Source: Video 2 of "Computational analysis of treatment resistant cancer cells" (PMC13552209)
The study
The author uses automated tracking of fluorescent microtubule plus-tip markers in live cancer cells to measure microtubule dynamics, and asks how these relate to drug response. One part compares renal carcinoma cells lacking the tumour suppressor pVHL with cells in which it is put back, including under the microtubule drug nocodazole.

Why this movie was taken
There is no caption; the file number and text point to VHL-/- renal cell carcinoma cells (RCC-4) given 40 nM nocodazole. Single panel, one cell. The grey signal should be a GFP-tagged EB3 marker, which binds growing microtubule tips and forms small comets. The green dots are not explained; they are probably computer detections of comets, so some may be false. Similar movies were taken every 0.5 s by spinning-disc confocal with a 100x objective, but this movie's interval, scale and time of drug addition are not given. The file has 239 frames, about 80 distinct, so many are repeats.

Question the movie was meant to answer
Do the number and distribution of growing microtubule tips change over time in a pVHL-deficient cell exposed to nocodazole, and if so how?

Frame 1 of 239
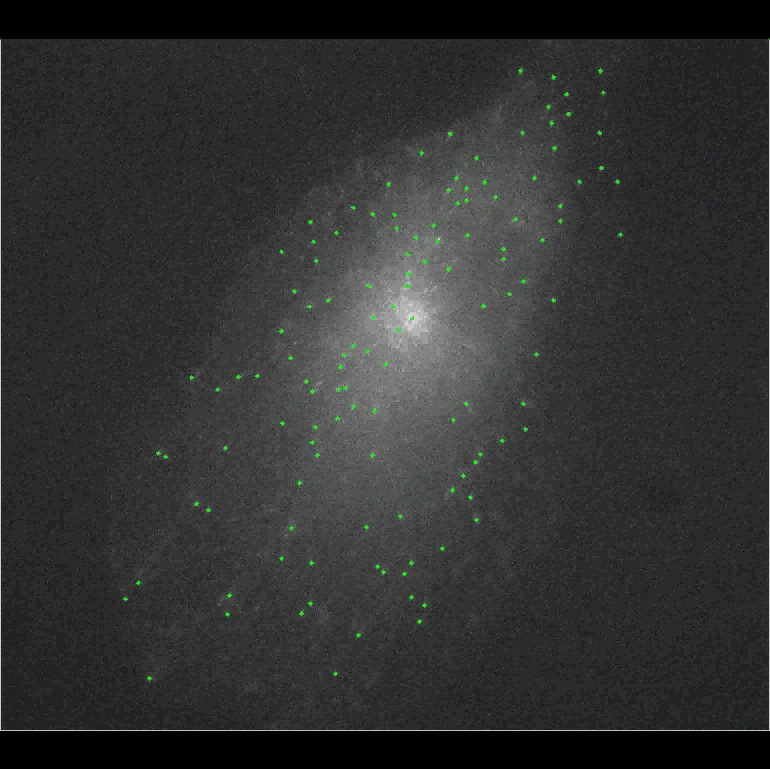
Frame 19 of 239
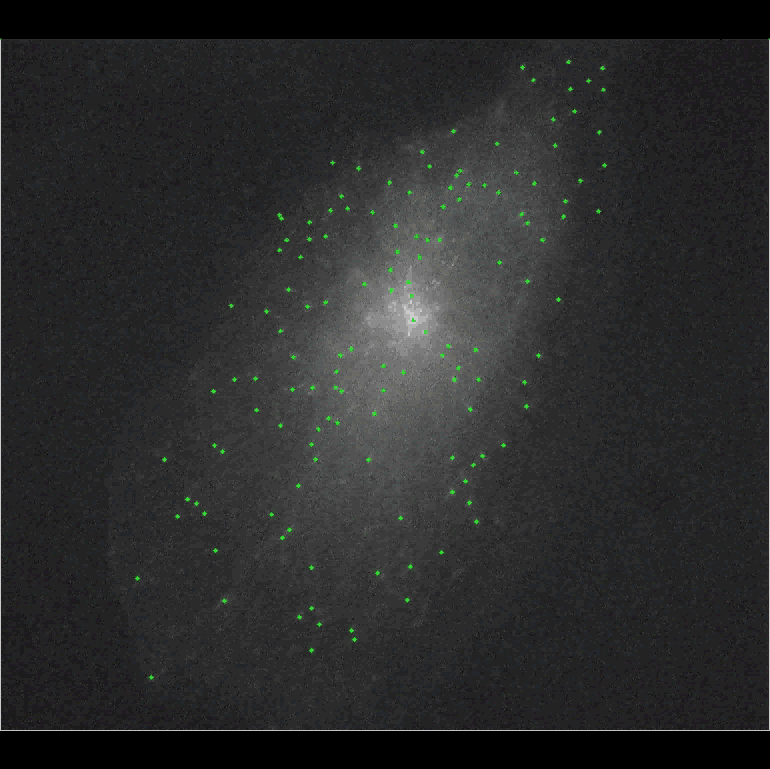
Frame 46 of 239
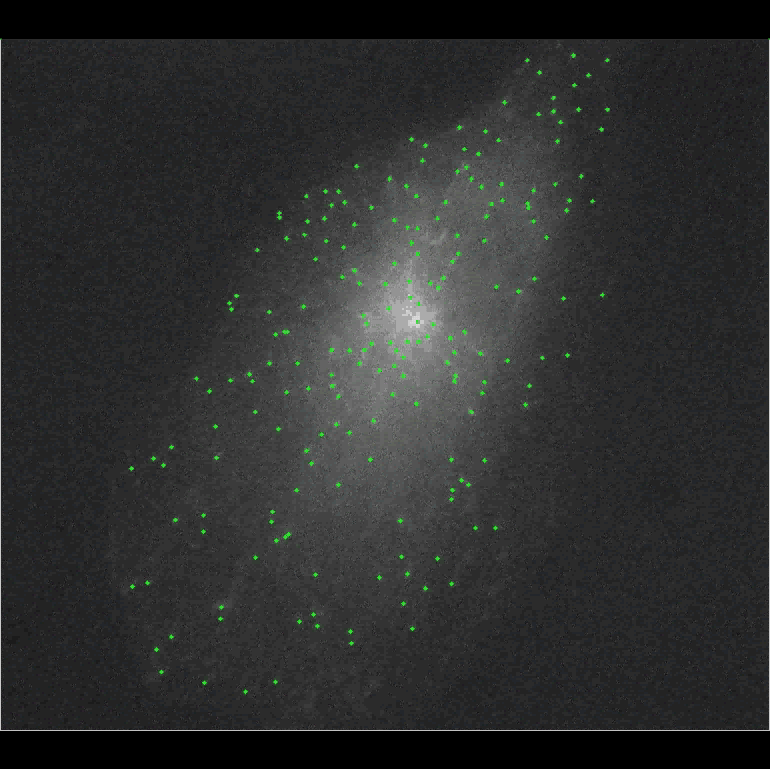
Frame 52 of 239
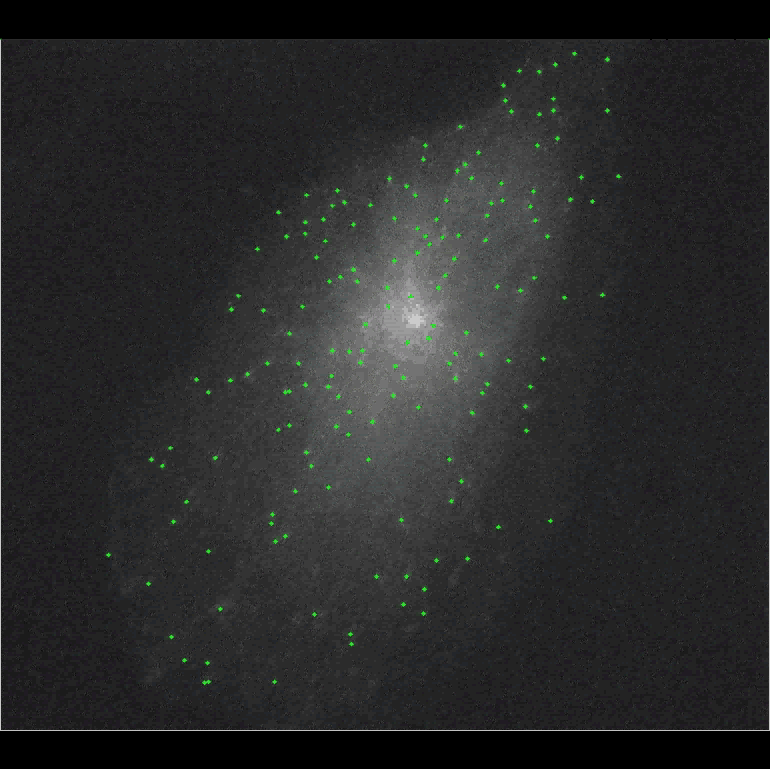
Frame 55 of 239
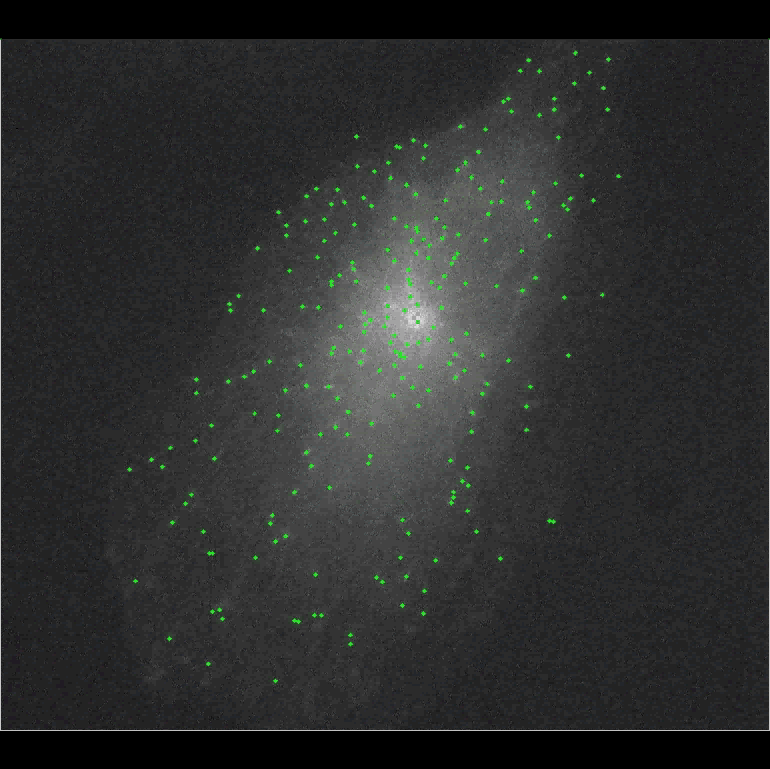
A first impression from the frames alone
Plus ends travel too little during the movie for growth to redistribute them. The notes measure an average outward step of about 0.05% of visible cell length per distinct image. Over about 80 images that is only about 4% of the cell length. Tips made at the centrosome could not reach the margins, so a stable distribution is almost guaranteed whether or not nocodazole changes nucleation. This qualifies the notes' main negative: the distribution looks steady partly because the observation window is short compared with growth. The no-spreading-cohort test also has limited power over one or a few images, although the abrupt loss of the ring between frames 91 and 94 still argues against a real cohort. The mean may be diluted by fixed or mismatched marks, so real comets could be faster.

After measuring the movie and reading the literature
Slow tips, but the tip pattern renews locally
In one film of one cancer cell, growing microtubule tips each advance only about 5% of the cell's length, yet new tips keep being marked far from the centre, so a large lasting change in tip birth there should still have shown.

Can the growing ends of microtubules travel far enough in this clip to reshape the array? Scale, interval, time of drug addition and an untreated control are all missing, so nothing here tests why the tips are slow or what nocodazole does. The evidence is one cell and 80 distinct images.

The measurement stands. Linked marks move outward in every annulus, at a median net 0.46 px per image, against a cell about 790 px long. That is 4-5% of cell length per movie. Fixed or mismatched marks do not hide a fast population: moving tracks alone have a median of 0.55 and a 99th percentile of 0.98 px per image, a wide search finds no faster peak, the grey signal with marks masked agrees, and kymographs show slow slanted lines. The longest track covers 62 px; the nearest margin is 173 px from the centrosome. None of 63 tracks starting within 50 px of the centrosome passed 100 px. Short travel is also seen in two of two other measurable movies.

The inference is half right. Removing starts near the centrosome leaves the array beyond 100 px unchanged, so its stability says nothing about centrosomal nucleation. But an array also changes by local gain and loss of tips. I tested whether outer starts are merely re-detected comets, and some are: faint grey signal precedes them, and 73 of 277 match an earlier track end, against 9 by chance. Joining such tracks lengthened median lifetime from 21 to 31 images, so my first turnover estimate was too high. Even so, 207 of 307 starts remain beyond 100 px, and halving all starts would lower outer tips to 0.83, then 0.71, then 0.63 of normal. Measured outer counts rose slightly, from 139 to 154, with a standard error near 5%. A large, sustained drop in local tip appearance would therefore have shown; a small or late one would not. What makes a tip appear, whether nucleation, rescue, end of a pause or focus, is untested.

The ring loss between frames 91 and 94 is detector flicker: marks drop everywhere while brightness holds and many return. It cannot argue against a cohort.

The paper says tips become sparser at once after drug, citing this movie. Counts do not fall here, but the drug time is unknown. I could see no figure or supplement. Short runs, centrosomal tips that do not reach the edge, and local growth are already described in fibroblasts; low-dose nocodazole slows EB3 comets elsewhere. This is a useful caution about a short clip, not a discovery.

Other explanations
(1) Full reader version, stability guaranteed by slow growth. For: travel 4-5% of length; merging slows turnover, and some re-detections surely remain. Against: two thirds of starts remain beyond 100 px after merging and thinning shows a 29% outer fall by images 40-50. 0.15. (2) True growth much faster, mean diluted. For: 313 of 590 tracks pass the moving filter, so many are slow or short. Against: moving-only median 0.55, no fast peak to 60 px, masked grey agrees, kymographs. 0.03. (3) Nocodazole slowed growth. For: 30-50 nM slowed EB3 from 329 to 236 nm/s elsewhere; with assumed 0.1 um pixels and 0.5 s this cell would be near 7 um/min against 18.7 untreated. Against: scale and interval unknown; Videos 5 and 6 have similar px/image. Untested; 0.3, compatible with the main reading. (4) Real cohort lost at frames 91-94. Against: count falls 286 to 126 in every annulus; 81 of 194 dots that later reappear are unmarked at 94, grey steady 99 to 95: detector flicker, so no evidence for or against a cohort. 0.03.

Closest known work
Nearest: PMC6698575 (opened), EB3 comets in 3T3 cells: growth runs of 5-6 um within 30 s, most centrosome-started microtubules did not reach the margin, most growth non-centrosomal. Same: short runs and local appearance. Differs: fibroblasts, no low-dose drug. What is left as new: only the cell type and drug setting, in one uncalibrated cell. PMC8606533 (opened): EB3 in HT1080 at 30-50 nM nocodazole, slower and shorter comets; same marker and dose, no redistribution question. PMC5962052 (opened): simulation; end distribution set by rescue, boundary and tubulin, settling over thousands of seconds, which partly favours the reader for slow full-array relaxation. PMC12080383 (opened): EB1 tracking in VHL-null 786-O; no redistribution analysis. Thoma 2010 (JCB), likely data source: not reached, so it may already contain the drug analysis.

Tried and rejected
First grey correlation run returned nothing; lighter rerun with injected control. My first turnover figures (lifetime 21 images, outer tips to 0.76 within 10-20 images of halved starts) were inflated by re-detection and are replaced by merged ones. Tail decay about 3.7 px at 0.55 px/image with a published 2-2.8 s decoration time suggests 0.3-0.4 s per image, too rough to fix the interval. Total dot count rose weakly (rho 0.21, p 0.06) and mean radius fell slightly (rho -0.27, p 0.015), so the distribution is not perfectly steady. Cause of detector flicker unresolved: no link to noise, background or brightness.

